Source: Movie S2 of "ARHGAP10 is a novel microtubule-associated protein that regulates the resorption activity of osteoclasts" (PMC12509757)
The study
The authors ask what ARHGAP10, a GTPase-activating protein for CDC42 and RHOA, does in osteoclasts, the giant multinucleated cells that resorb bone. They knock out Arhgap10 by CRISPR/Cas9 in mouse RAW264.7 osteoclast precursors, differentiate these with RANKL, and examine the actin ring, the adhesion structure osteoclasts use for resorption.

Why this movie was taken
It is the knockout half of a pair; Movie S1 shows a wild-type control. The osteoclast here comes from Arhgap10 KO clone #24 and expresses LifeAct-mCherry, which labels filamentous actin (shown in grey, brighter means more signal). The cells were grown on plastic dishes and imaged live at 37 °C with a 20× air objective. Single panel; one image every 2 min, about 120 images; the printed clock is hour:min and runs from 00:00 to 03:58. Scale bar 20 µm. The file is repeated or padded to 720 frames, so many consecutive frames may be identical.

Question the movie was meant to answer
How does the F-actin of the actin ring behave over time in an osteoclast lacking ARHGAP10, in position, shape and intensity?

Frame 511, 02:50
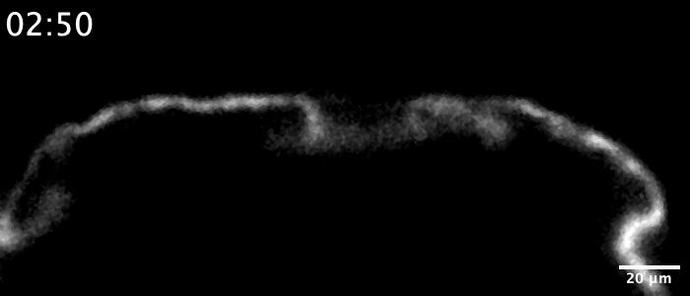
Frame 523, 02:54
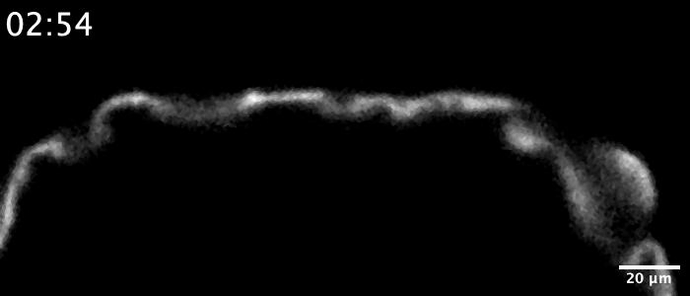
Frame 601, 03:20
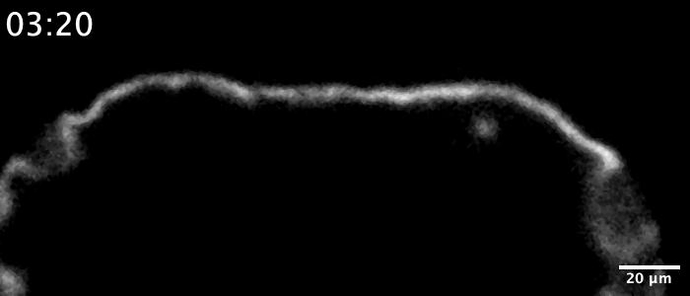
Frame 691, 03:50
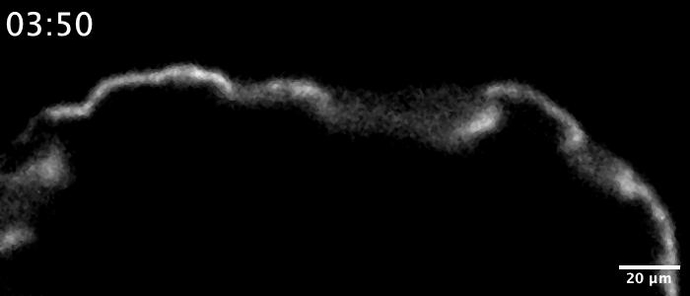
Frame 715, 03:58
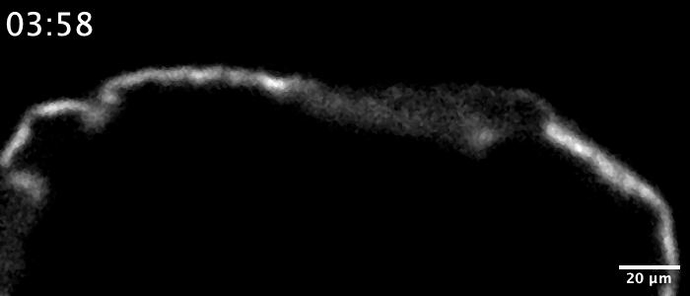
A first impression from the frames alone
The belt appears to peel inward from the margin behind the wave front while a new belt forms outside. Seen: at 03:44 an F-actin band leaves the margin near the crest and runs obliquely inward over roughly 55-60 µm to a dense patch about 15 µm inside a thin border belt; similar oblique bands appear at 03:50 and 03:58. Inference: if the wave travels at the roughly 17 µm/min noted, distance behind the front acts as a time axis, and the slope corresponds to an inward shift of about 4-5 µm/min. Each loosening may thus be an inward-moving actin wave or contracting band shed from the edge, not just a local fall and recovery of F-actin. This is an alternative to the notes' view of in-place turnover. Repeated assembly of podosomes on the inner side would look the same as contractile pulling.

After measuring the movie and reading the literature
Osteoclast edge belt shifts inward as replacement forms
In one giant bone-resorbing cell lacking ARHGAP10, many of the waves that break up the actin belt at its edge are followed by a band of actin appearing deeper inside the cell, sometimes while a fresh belt is already forming outside; this was almost absent in the one normal cell filmed.

Three limits come first. One KO and one WT cell were filmed, so genotype is untested. Images 2 min apart cannot follow one passage continuously. No marker separates sliding actin from new assembly.

Osteoclasts on plastic hold a peripheral belt of podosome F-actin. In this Arhgap10 KO cell the belt loosens in repeated waves. Does F-actin fall and recover on the spot, or shift inward while another belt forms outside?

Snapshots show the reported shape. Late in the movie, oblique bands leave the margin and end in patches 12-24 µm inside a thin outer belt. At 03:44 the gap falls almost to background. In hour 4 a site repeats about every 8 min, and well-tracked patches step left at about 14 µm/min.

A snapshot can mislead, so I counted belt losses at nine fixed margin positions. In the second two hours, inner F-actin lay progressively deeper from 2 min before to 2 min after the loss in 73 of 129 events. Played backwards, the movie gave 7 of 103. The WT cell gave 4 of 101. The stricter picture, a detached band with a new belt already outside, occurred in 22 of 129 KO events and 0 of 170 WT events. The aligned average moves from 7.7 to 10.4 to 12.7 µm in KO, but 7.4, 8.4, 7.6 in WT.

The pattern is not universal. Fifty-six of 129 late events did not progress inward, nor did 83 of 107 early ones. It grows with time, so imaging time or cell state could explain it. Aliasing is a live rival: a faster wave running the other way would reverse the order, and I cannot exclude it. Simple edge retraction is unlikely alone, since faint signal stays near 2 µm while the peak is near 12 µm, but some retraction fits.

Mechanism is open. The patch brightens and vanishes within 2 min; contraction and inner assembly both predict that. Actin was not conserved between belt and band. Speed ranges from 1-2 µm/min by centroid to 1.7-4.8 by slope, and the automated slope is lower still. The reader's 4-5 is not established.

The paper reports instability as reduced overlap; its Fig. 4A shows one inward step without comment. The nearest work saw retrograde flow in the zipper structure, brief flow in belts and travelling waves in the same cell line. What remains new is this repeated inward shift with occasional replacement outside, in one cell. Imaging at 5-10 s with actin speckles and a membrane marker, in several cells of each genotype, would decide it.

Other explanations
1. In-place fall and recovery: about 5% as the account of late KO events as a group; it may describe the 56 of 129 that do not progress. Against: 73 of 129 progress, 7 of 103 when time is reversed.
2. Whole-edge retraction and re-spreading: about 10% as sole cause. Against: with the belt low and peak at median 12.4 µm, faint signal still reaches median 2.2 µm (90th percentile 4.5) versus -0.4 with intact belt. For: that faint edge is itself about 2.6 µm further in, so some retraction is compatible. No membrane or phase image; clipped background.
3. Temporal aliasing: about 8%. With 2-min images an 8-min leftward wave cannot be told formally from a faster one (for example 2.7 min running right), which would reverse the inferred radial order; podosome-structure oscillations of 1-3 min are published. Against: successive patch steps are consistent, -76 to -107 px. My earlier appeal to the Nyquist limit was circular and is withdrawn. Needs 5-10 s imaging.
4. Oblique shape set by local margin shape: about 3%. Depth is measured normal to the margin at fixed positions.
5. Focus, saturation, splicing, bleaching: about 2%. Mean signal rises 7.1 to 8.8; images unique. Widefield 20× 0.45 NA cannot place the band in z.
6. Imaging time, phototoxicity or cell state instead of genotype: not excluded; 24 of 107 early rises to 73 of 129 late.

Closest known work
Nearest, PMC5550915 (opened): EGFP-actin in RAW264.7 osteoclasts; consistent retrograde flow in the fusion zipper structure, 3.32±1.94 µm/min; directional flow in podosome belts only for short times; travelling waves observed in podosome-free areas. Same: inward actin motion in the same cell line at a comparable rate, and waves. Left as new: repeated inward shift after lateral belt loss, sometimes with a replacement belt outside, in an ARHGAP10-null cell.
PMC5979552 (opened): review proposing self-organised actin waves behind sealing-zone formation.
PMC8639228 (opened): Tubb6 KO belt overlap 69.56% to 55.79% at 3 min; no radial direction in passages read.
PMC5070766 (opened): cites assembly at the outer and disassembly at the inner rim of sealing zones; same polarity of turnover, no separate detached band in passages read.
PMC3900720, PMC10834693, PMC1779809 (opened for search terms): no such pattern in passages returned.
PMC10202956 and PMC9206115 (search abstracts only): podosome-cluster waves; a RhoGAP chasing Rho waves.

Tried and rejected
Depth kymograph: too aliased for speed. Zone cross-correlation: chiefly anticorrelation at zero lag, only modest skew with depth. Phase speed: period-dependent; at T = 8 min delay stops increasing beyond about 16 µm. Automated slope of all low-belt runs: 0.033-0.062, -0.023 in first half; against a universal 4-5 µm/min. Mass transfer: belt and inner sums anticorrelate (-0.59) but their sum varies (760) as much as the belt alone (726), so transport of a conserved belt was not shown. All pairwise patch steps: biased left but broad, so tracks are reliable only for the runs quoted. The 91%-deeper-than-the-previous-image figure is dropped as evidence: images were picked for depth, and the 18 WT images picked the same way give 100%. Searches on ARHGAP10 waves and double belts: nothing closer.

